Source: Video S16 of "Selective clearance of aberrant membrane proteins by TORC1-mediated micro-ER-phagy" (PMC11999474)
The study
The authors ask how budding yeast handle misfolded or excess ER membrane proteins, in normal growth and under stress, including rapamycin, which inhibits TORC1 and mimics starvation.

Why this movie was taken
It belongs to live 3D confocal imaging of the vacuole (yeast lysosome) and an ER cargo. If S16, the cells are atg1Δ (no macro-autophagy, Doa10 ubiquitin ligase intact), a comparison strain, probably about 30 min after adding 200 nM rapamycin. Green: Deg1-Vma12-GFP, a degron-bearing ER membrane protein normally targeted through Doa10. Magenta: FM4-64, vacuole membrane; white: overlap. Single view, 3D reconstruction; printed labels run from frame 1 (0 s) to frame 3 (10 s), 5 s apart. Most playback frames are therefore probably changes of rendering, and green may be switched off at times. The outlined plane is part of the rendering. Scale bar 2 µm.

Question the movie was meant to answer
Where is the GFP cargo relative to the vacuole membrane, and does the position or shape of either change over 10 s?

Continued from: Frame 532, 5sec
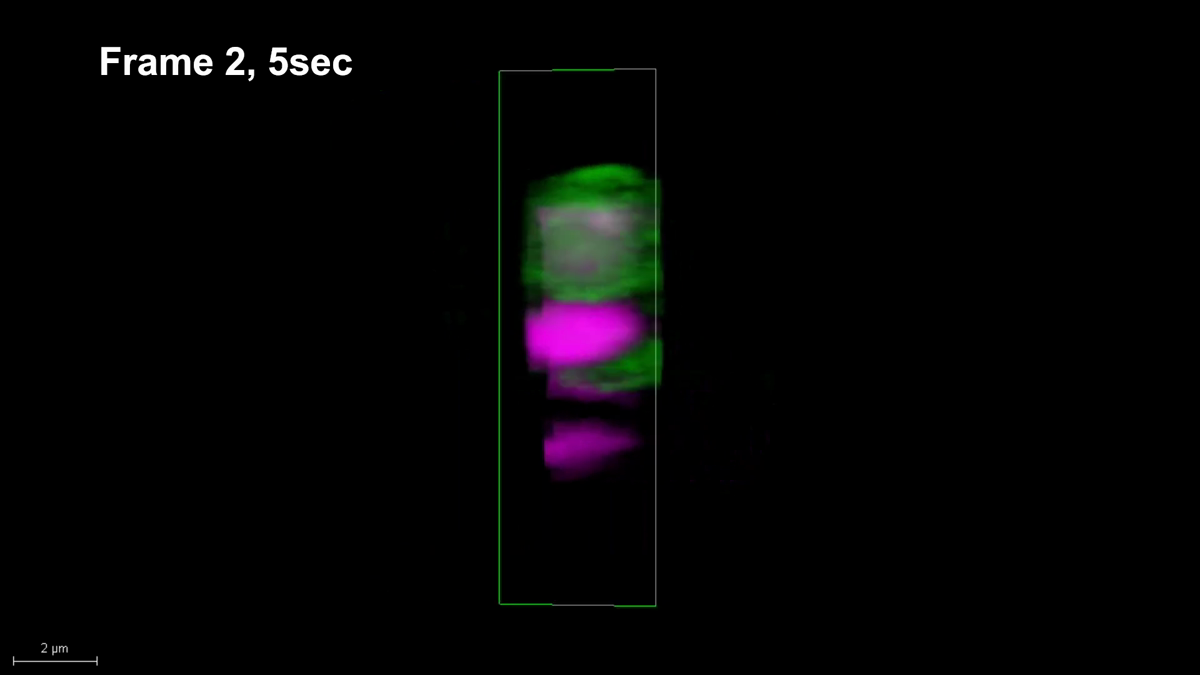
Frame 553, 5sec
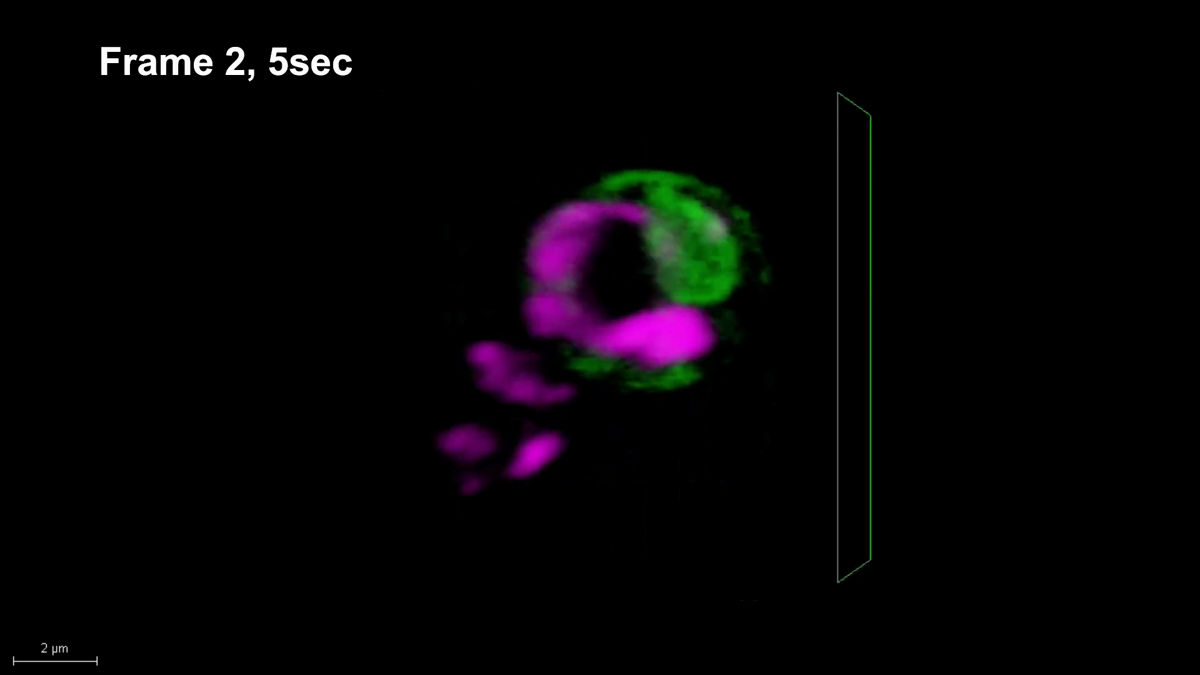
The cell is still at 5 s, so neither ER nor vacuole has moved; the turn from edge-on toward the opposite face separates them again. As the vacuole wall clears the nucleus, the broad overlap resolves into a pale band where the two organelles meet, consistent with a nucleus–vacuole contact. Faint GFP beside the opposite wall first spills over the lumen, then shrinks back to the wall as the view opens. It is probably cortical ER lying across the vacuole, because the opened lumen shows no visible GFP.

The cargo spot at the lobe–ring junction does not reappear in this oblique view. The bright main body of the FM4-64-rich lobe now lies between it and the viewer and can hide it, so this shows neither release nor degradation, but it adds no evidence for enclosure.

One correction: the other FM4-64 patch now settles at the nucleus's outer margin, so I was wrong to move it above or below the nucleus; a docked endosome or vacuolar extension there still fits.

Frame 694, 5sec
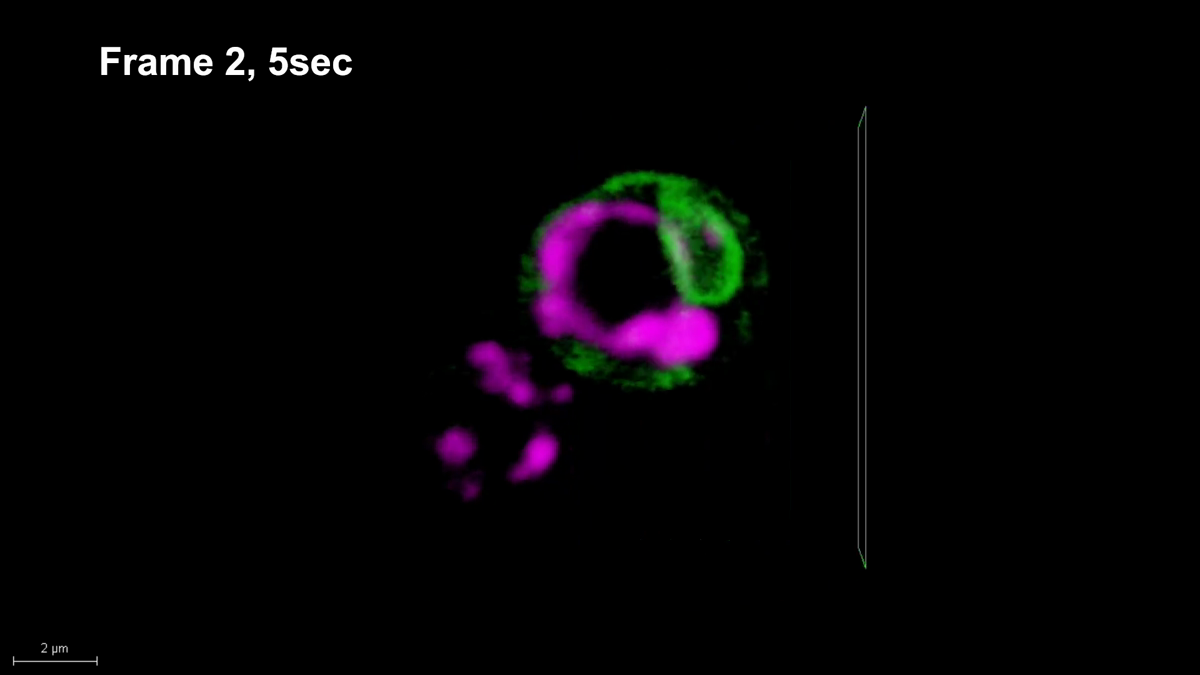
The cell is still at 5 s, so neither ER nor vacuole has moved. Turning it fully to the opposite face and cutting away, then restoring, the GFP recovers the cargo spot missing from the last view. A faint pale spot sits within the smaller bulge of the FM4-64-rich lobe, vanishes with the GFP and returns with it, then dims again as the volume tilts. From this face it is about half as bright as from the first, as it was at 0 s, so its earlier absence was masking by strong FM4-64, not cargo loss. The cargo again lies nearer the first face, with less FM4-64 in front of it there than behind. An open pocket or an ER strand lying against a fold therefore fits at least as well as complete enclosure.

Without GFP, the vacuole membrane is continuous and thin along the nucleus, and the large lumen stays free of visible GFP after it is restored. The pale band here fits close nucleus–vacuole apposition.

One correction: the other FM4-64 patch falls inside the nuclear outline, not at its outer margin, and joins the vacuole ring by a short neck. It is more likely a vacuolar extension over, under or indenting the nucleus, though a docked endosome could look similar.

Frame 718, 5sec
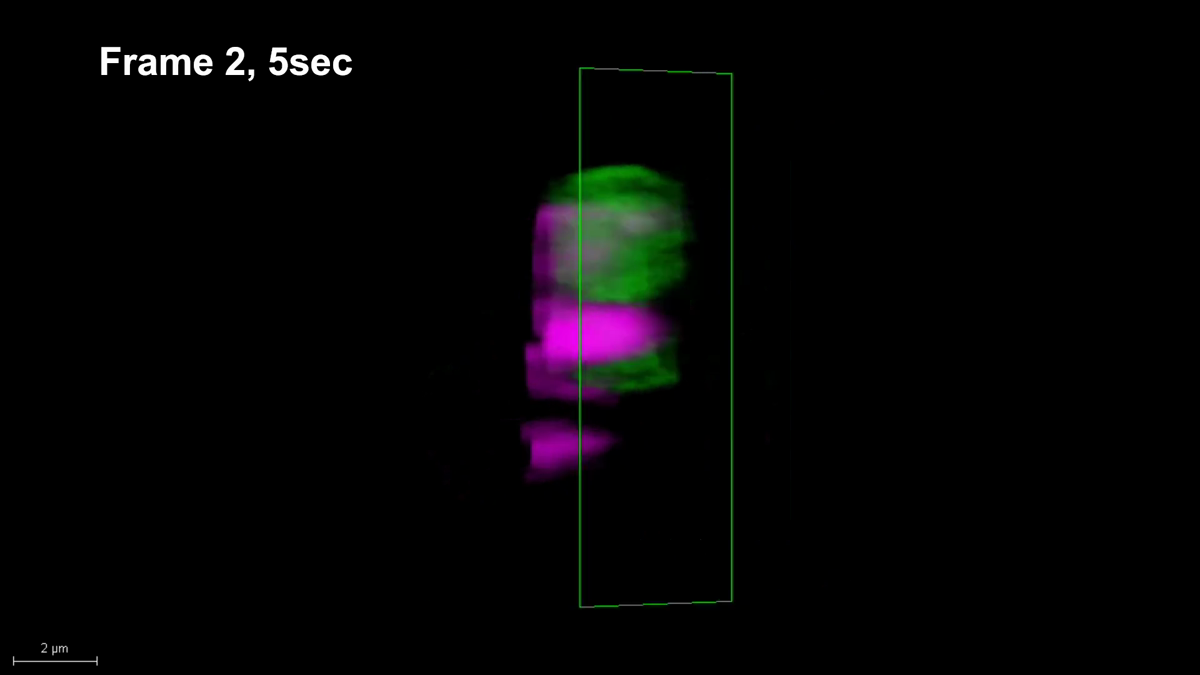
The cell is still at 5 s, so neither ER nor vacuole has moved; the volume has turned from nearly face-on to edge-on. The narrow pale band at the nucleus–vacuole boundary broadens over the nuclear ER as the two organelles slide into line, so the final wide overlap does not mean cargo has spread into the vacuole membrane. The faint GFP that appears over the cortex-facing vacuole wall partway through is probably overlying cortical ER, since the lumen is free of visible GFP while open.

The cargo spot in the lobe's smaller bulge cannot be followed here: bulge and main body merge into one intensely stained spindle, which could hide it. Capture is neither supported nor excluded.

The other FM4-64 patch shifts from inside the nuclear outline to its outer margin, as expected if it lies toward one face of the nucleus. No neck to the vacuole is visible as it moves away, so the connection I described may have been projection, making a docked endosome at least as likely as a vacuolar extension.

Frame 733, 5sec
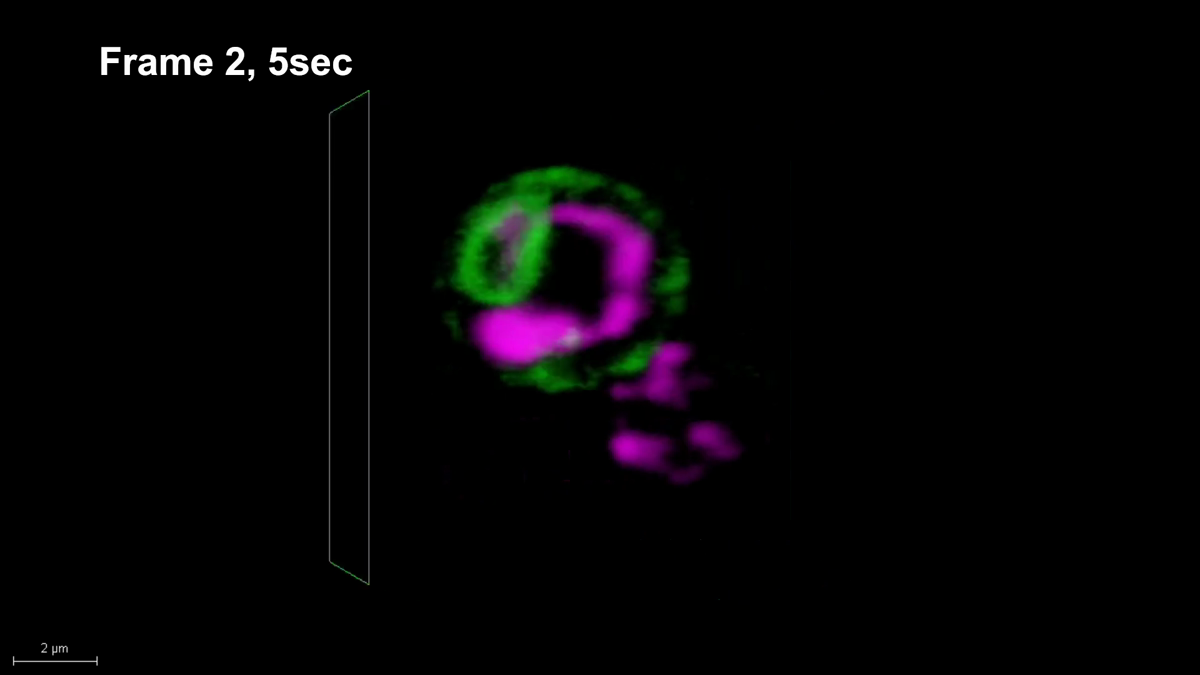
The cell is still at 5 s, so neither ER nor vacuole has moved, but the turn to face-on brings the cargo spot back. It emerges as a pale streak where the FM4-64-rich lobe narrows into the vacuole ring, then sharpens into a compact spot as the lobe stops lying in front of itself. Its loss edge-on was therefore masking, not degradation. FM4-64 lies on both sides of it and a thin gap separates it from most of the cortical ER below, so ER held in a vacuolar fold or a small micro-ER-phagy pocket both fit; closure is not shown. The opened lumen holds no visible GFP.

By contrast, GFP over an FM4-64 body near the adjoining compartment separates into neighbouring cortical ER, so that overlap was mere alignment.

One correction: the FM4-64 patch in the nuclear outline runs on from the vacuole ring partway through the turn, so vacuole wall passing over or under the nucleus now seems likelier than a docked endosome.

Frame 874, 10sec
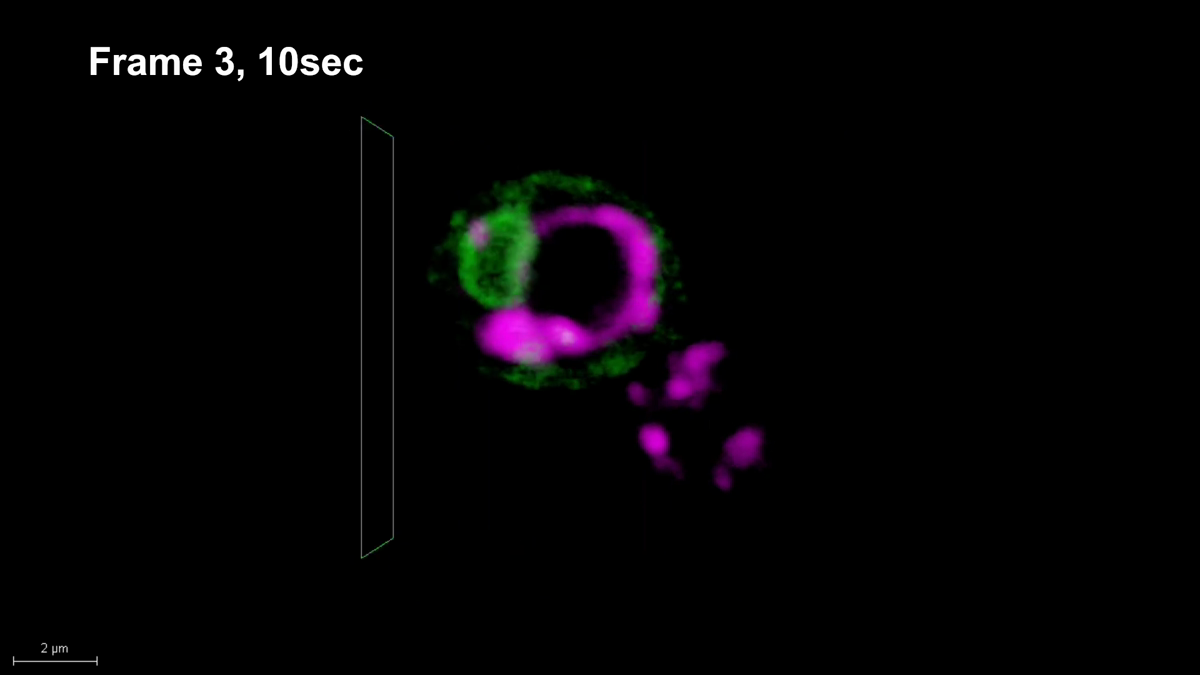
The cargo-bearing spot is still lodged at the vacuole's edge at 10 s, so this association has lasted through all three time points without visible release. It lies within the smaller bulge of the FM4-64-rich lobe, disappears when GFP is cut away, and returns before the nuclear envelope does, clear of the cortical ER below. FM4-64 surrounds it in projection, as expected for a micro-ER-phagy pocket, though ER gripped by a fold could look the same. If this is atg1Δ, an autophagosome is an unlikely source. In doa10Δ atg1Δ cells, capture events averaged about 7–13 s depending on the imaging method, and 0.82 µm in size [PMC12365329]. This spot is only about 0.25 µm wide, near the resolution limit, and shows no capture over a similar time.

The ER's GFP has weakened again, by nearly half in the cortex and more modestly at the nuclear envelope, while FM4-64 holds steady. With no visible GFP in the large lumen, bleaching is likelier than delivery or degradation.

The waist between the lobe's two parts is a little deeper, so the constriction beside the cargo is probably progressing, although a depth shift remains possible. The second pale patch, on the lobe's cortical side, is probably overlying cortical ER.

On the nucleus's far side, the FM4-64 body is now separated from the vacuole ring by a largely dark gap in a view where it was joined before. It may have detached, which favours a docked endosome over passing vacuole wall.

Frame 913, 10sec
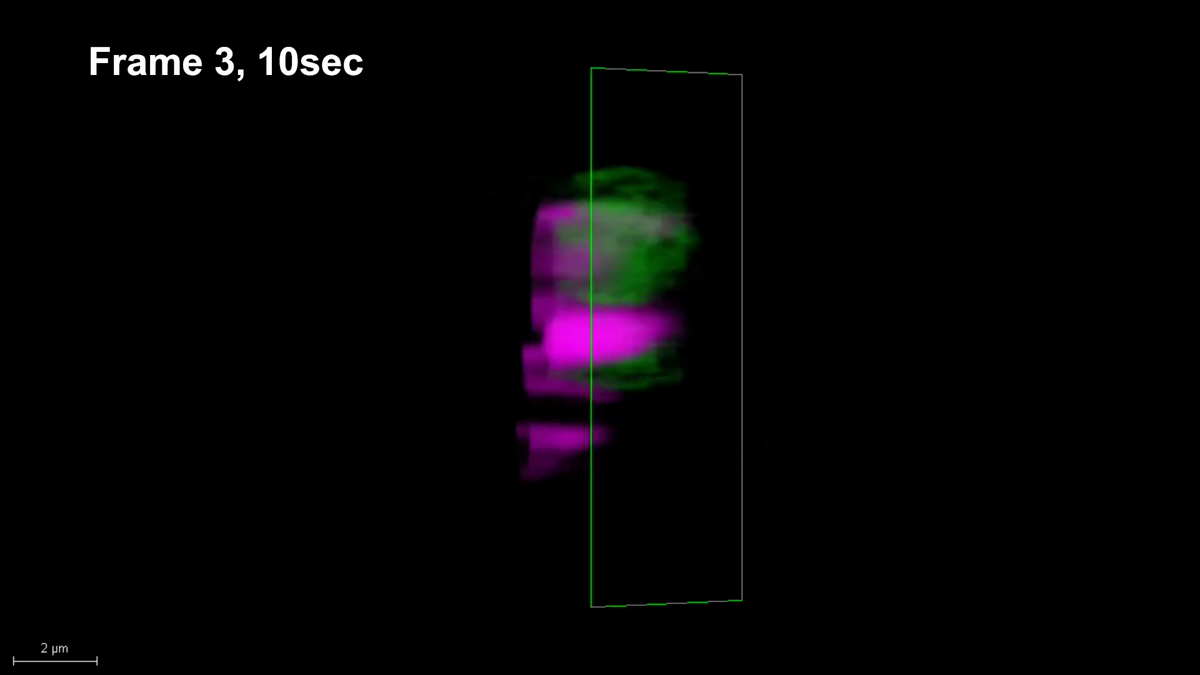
The cell is still at 10 s, so neither ER nor vacuole has moved; the volume has turned through face-on to beyond edge-on. Face-on, the cargo spot is sharp inside the smaller bulge of the FM4-64-rich lobe. It then draws out into a faint streak where the lobe tapers, and is lost as intense FM4-64 comes into line with it. That sequence resembles the 5 s volume, so the cargo is probably held stably in a vacuolar fold or pocket, with closure still unproven.

The second pale patch slides to the lobe's cortical edge and fades as the cortical ER separates, which supports overlay. The opened lumen shows no visible GFP.

The nuclear envelope's GFP looks crisp face-on, yet its total signal is still only a little over half that at 0 s, and the cortical ER's about a third. Viewing angle therefore does not explain the dimming, and bleaching still fits best. The other FM4-64 patch crosses the nuclear outline and meets the vacuole ring in projection, so the gap seen earlier does not exclude a vacuolar extension.

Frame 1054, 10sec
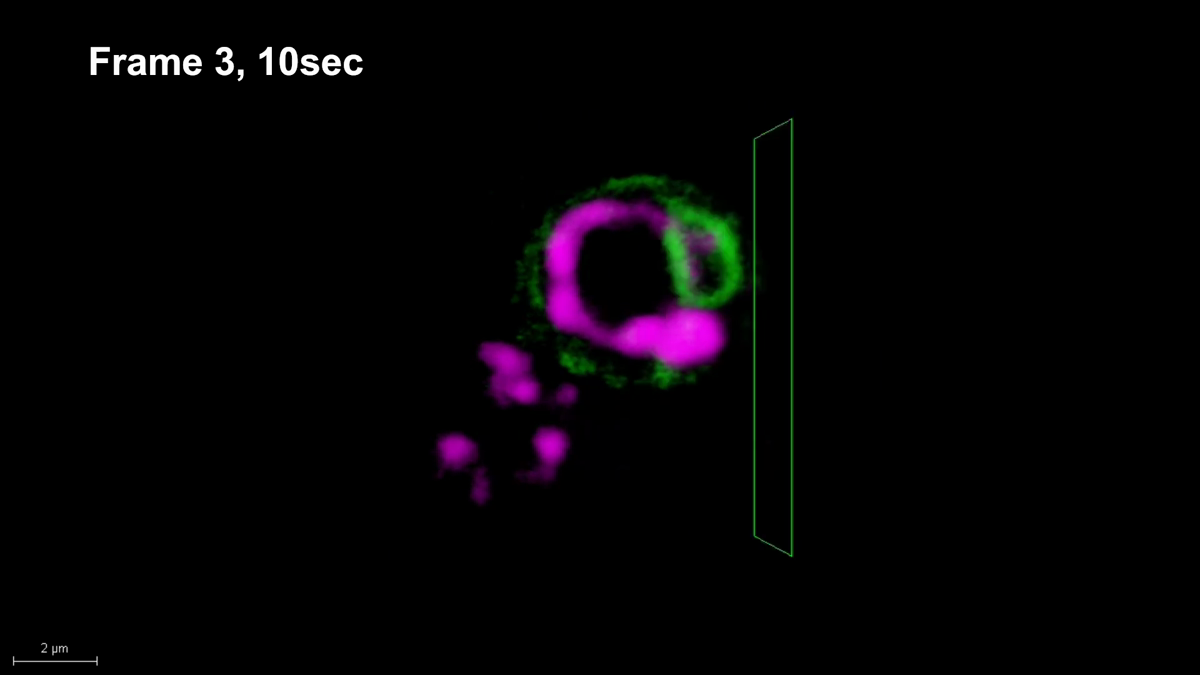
The cell is still at 10 s, so neither ER nor vacuole has moved. Turning it to the opposite face and removing, then restoring, the GFP again tests where the cargo lies. A small faint spot marks the smaller bulge of the FM4-64-rich lobe at the position that mirrors the first face, but at only about a third of its brightness there. As at 0 s and 5 s, strong FM4-64 lies in front of the cargo from this side. A broader pale haze over the larger body, near nuclear and cortical ER, is probably those ER membranes aligned with the lobe. Both disappear with the GFP and return with it. Neither release nor enclosure is shown, and the weak signal from this side favours cargo lying toward one face of the lobe.

Without GFP, the vacuole membrane is a continuous ring, thin along the nucleus. Part of that wall falls inside the nuclear outline, consistent with a vacuole curving closely against the nucleus in depth. The opened lumen holds no visible GFP.

The other FM4-64 patch abuts the thin wall through a short neck, so a vacuolar extension or docked endosome both remain possible.

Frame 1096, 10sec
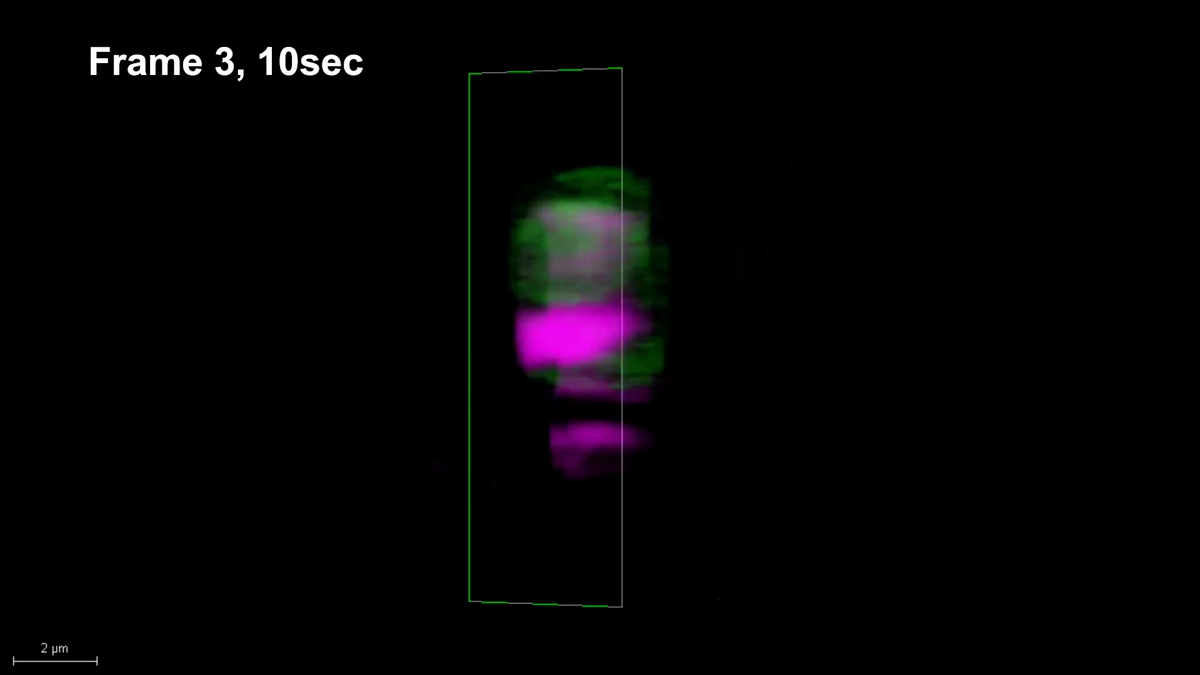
The cell is still at 10 s, so neither ER nor vacuole has moved; the volume has turned from near face-on to edge-on. The vacuole's thin wall, which had seemed to run inside the nucleus, shifts onto the vacuole-facing side of the nuclear envelope as a pale band. This fits two membranes closely apposed along a curved contact, with no sign of cargo crossing it. The large lumen shows no visible GFP until the turn closes it from view, and the broad overlap seen edge-on is again alignment in depth.

No distinct cargo spot can be followed in the FM4-64-rich lobe, whose two parts merge into one intense spindle. Masking is likely, so uptake and release remain untested here.

One correction: the other FM4-64 patch moves to the nucleus's outer margin while the vacuole wall moves the opposite way, so the short neck between them was probably projection. A docked endosome is again favoured, as in the similar turn at 5 s.

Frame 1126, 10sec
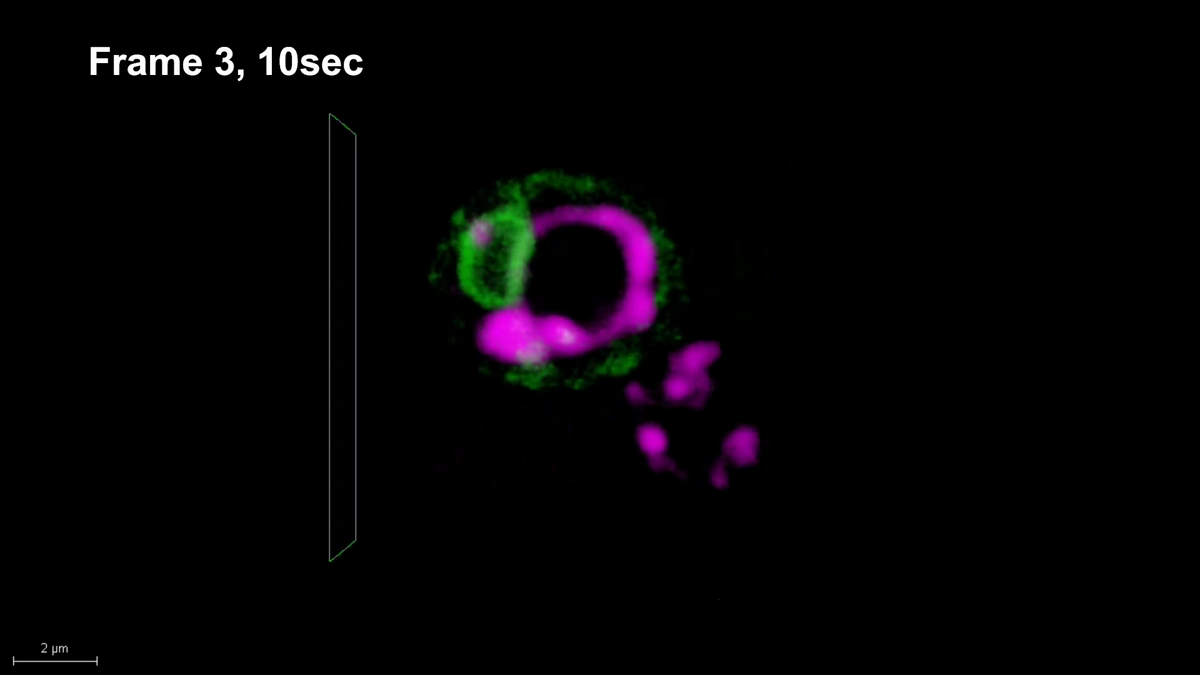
The cell is still at 10 s, so neither ER nor vacuole has moved, but the turn back to the first face recovers the cargo that was masked edge-on. A faint streak appears where the FM4-64-rich lobe tapers into the vacuole ring, then tightens into a compact spot inside the smaller bulge, at least in projection. The 0 s and 5 s volumes gave a similar sequence, and the spot lies within about 0.1 µm of where it began, so the cargo is probably held at this site for 10 s. A micro-ER-phagy pocket or ER gripped by a fold both fit; neither closure nor scission is shown, and the large lumen holds no visible GFP.

The second pale patch emerges only as cortical ER comes into line with the lobe's cortical side, which again points to overlay. An FM4-64 body near the adjoining compartment loses its pale signal as cortical ER separates from it.

